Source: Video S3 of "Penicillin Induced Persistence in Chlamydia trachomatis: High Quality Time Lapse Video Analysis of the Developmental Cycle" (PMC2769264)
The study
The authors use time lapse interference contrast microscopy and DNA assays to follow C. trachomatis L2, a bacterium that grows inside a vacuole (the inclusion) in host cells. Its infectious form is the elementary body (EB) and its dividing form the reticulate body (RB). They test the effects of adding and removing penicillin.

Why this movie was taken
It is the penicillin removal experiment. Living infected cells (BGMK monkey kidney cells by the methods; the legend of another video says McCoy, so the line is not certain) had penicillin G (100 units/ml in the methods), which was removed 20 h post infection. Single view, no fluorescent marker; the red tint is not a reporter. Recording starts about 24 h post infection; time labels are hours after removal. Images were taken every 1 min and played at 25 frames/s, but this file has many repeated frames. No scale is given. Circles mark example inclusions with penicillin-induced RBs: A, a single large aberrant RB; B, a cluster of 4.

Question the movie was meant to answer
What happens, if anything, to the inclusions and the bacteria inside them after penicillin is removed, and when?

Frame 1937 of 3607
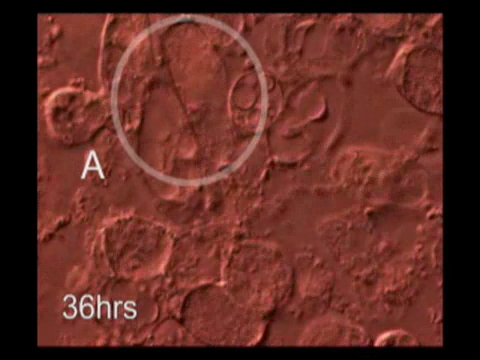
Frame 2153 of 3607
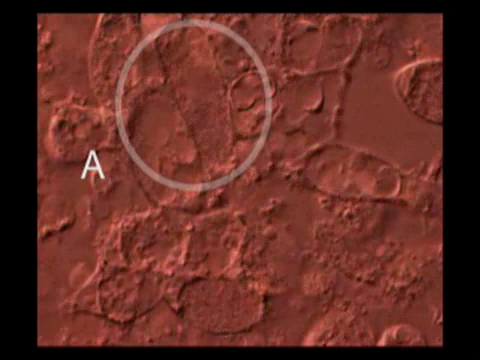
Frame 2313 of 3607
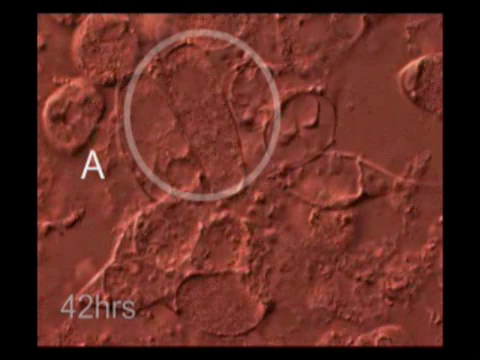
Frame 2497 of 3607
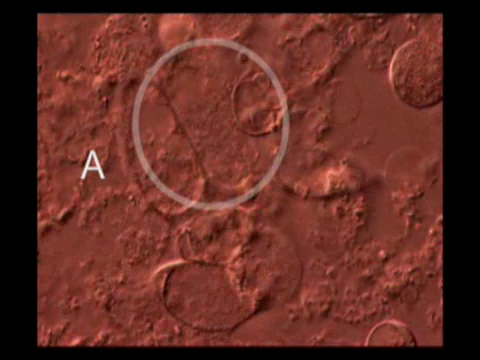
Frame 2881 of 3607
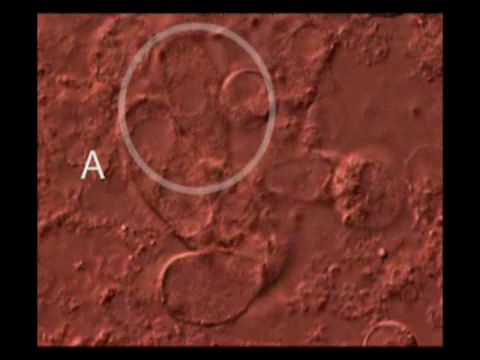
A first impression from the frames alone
A compartment with a few rounded bodies may become a second evenly grained, full inclusion very late. Seen: around frames 1937-2313 this compartment is mostly clear, with one or two rounded bodies near its base. From about 2677-2881 its lower end looks like a rounded, finely grained pouch. By 3190-3293 a rounded, evenly grained body lies in the same place, and it persists to the end with a coarse side lobe. The notes treat the early compartment and the late rounded cell separately. Inference: if they are one lineage, this is a recovery lagging the other packed inclusion by many hours, and the side lobe would be host cytoplasm and nucleus pushed aside. Against this, the late grain moves less than in the lost packed inclusion, and cells shift a great deal between 2497 and 3190.

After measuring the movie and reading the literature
One bacterial vacuole may refill very late
After penicillin was washed out, one of three Chlamydia vacuoles measured in the movie stayed mostly clear for about two days and later showed a modest amount of fine moving grain, which may be slow regrowth of bacteria but could partly be a change of focus as its host cell rounded up.

Chlamydia treated with penicillin becomes a few large aberrant bodies in a mostly clear vacuole; after wash-out some vacuoles fill again with small moving bacteria. Does the clear compartment beside inclusion A do so very late, ending as the rounded cell below it?

The limits come first. Nothing here identifies the late grain as bacteria. It appears around a jump at frames 3123-3130, where debris on the left also loses sharpness, while the host cell rounds up. A wider shift search, added as a check, removed most of the apparent rise at 56 h (0.23 to 0.10). No uninfected rounding cell was measured.

What is seen is one compartment, followed by eye from 1660 to the end and with continuous borders in a kymograph; landmarks carry across the jump. A different oval inclusion underneath was packed by 1940 and gone by 3396, so this is at least the third grained inclusion, not the second.

Of three inclusions measured, two pack clearly: A reaches 48% moving area at about 40 h after removal and later 84%; the oval reaches 88% before that. The third, C, has a clear part with 0-4% until about 47 h. With cell motion corrected, the whole of C stays at 6-10% until about 57 h, then reads 19% and 26%, then 16-17%; A and the oval read 44-42% and 32-33% in the same windows as C's 19-26%; host-like side lobe and static debris read 0%. In a small central box C's grain and motion are close to A and the oval. C is thus partly grained, not evenly packed.

My preferred account is slow, incomplete recovery in one inclusion (0.55). A focus or rounding reveal (0.25) and host material (0.15) are live rivals. The cause of the delay, budding as the route, and entry of newly released bacteria are untested.

The source paper already says emergence takes 10-20 h, varies across a broad time range and fails in some inclusions. All five figure files were opened: only Figure 4 includes removal, as population DNA ending about 34 h after it. A later paper calls reversion very asynchronous; another finds no infectious recovery without cycloheximide. S1 and S2 have no removal step, so there is no replicate.

What is left is one tentative timed example, 10-17 h behind its neighbour if real. It fits known biology and does not establish how many apparently failed inclusions are merely slow.

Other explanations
1) Focus or rounding reveals grain that was there earlier, so there was no late filling. For: left debris sharpness drops and field correlation dips at 3123-3130; autofocus in Methods. Against: long clear phase next to grained A. 0.25.
2) Host cytoplasm or a membrane bubble of a dying, rounding cell. For: motion stays low and falls late; no rounding uninfected cell was available as a control. Against: texture near A and oval; side lobe coarse and static (lag correlation 0.84 in a check, moving fraction 0.00). 0.15.
3) Mistaken identity. Oval and C are visible together up to 3382, and C's borders are continuous. 0.03.
4) Newly released bacteria entering the cell and inclusion, rather than regrowth from the resident bodies. Cannot be tested here; neighbours had already lysed. The authors argue against new infection in general because small RBs appear inside existing inclusions. This concerns the origin of the grain inside the 0.55 above, not its presence.

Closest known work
PMC2769264 (source, opened) is nearest: same recovery, a broad time range and inclusions that do not resume; it gives 10-20 h for emergence, not for packing, and no individual late inclusion. PMC3866801 (opened in passages): states reversion from penicillin persistence is 'very asynchronous', citing the source; cultures, not single inclusions. PMC6467971 (opened in passages): recovery screen, RB morphology not fully reverted after penicillin removal; no single-inclusion lag in the passages. PMC3871543 (opened in passages): L2 in HeLa, no infectivity regained after withdrawal unless cycloheximide was present; the source also used cycloheximide. PMC13729156 (opened in passages): mutant with impaired recovery; no lag distribution in the passages. PMC7567582 (search opening only): single-inclusion kinetics of normal development. Left as new: at most one timed example of a late, partial case.

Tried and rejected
Raw frame difference for cuts: dominated by compression noise, replaced by blurred correlation. First whole-compartment measure gave no output, rerun. Cross-movie motion score for S2 rejected because of moving debris. Early C_low values in a check discarded because the ring may lie in the box. The ~56 h onset was withdrawn after the wider shift search. Stricter thresholds lower C, and also A and oval: with grain above 2.5 C is 0.22-0.30 then 0.13-0.12; with correlation below 0.4 it is 0.16-0.17 then 0.12-0.15. The needed tests that could not be run: bacterial label, inclusion membrane label, original 2040x1536 frames, uninfected rounding cell.

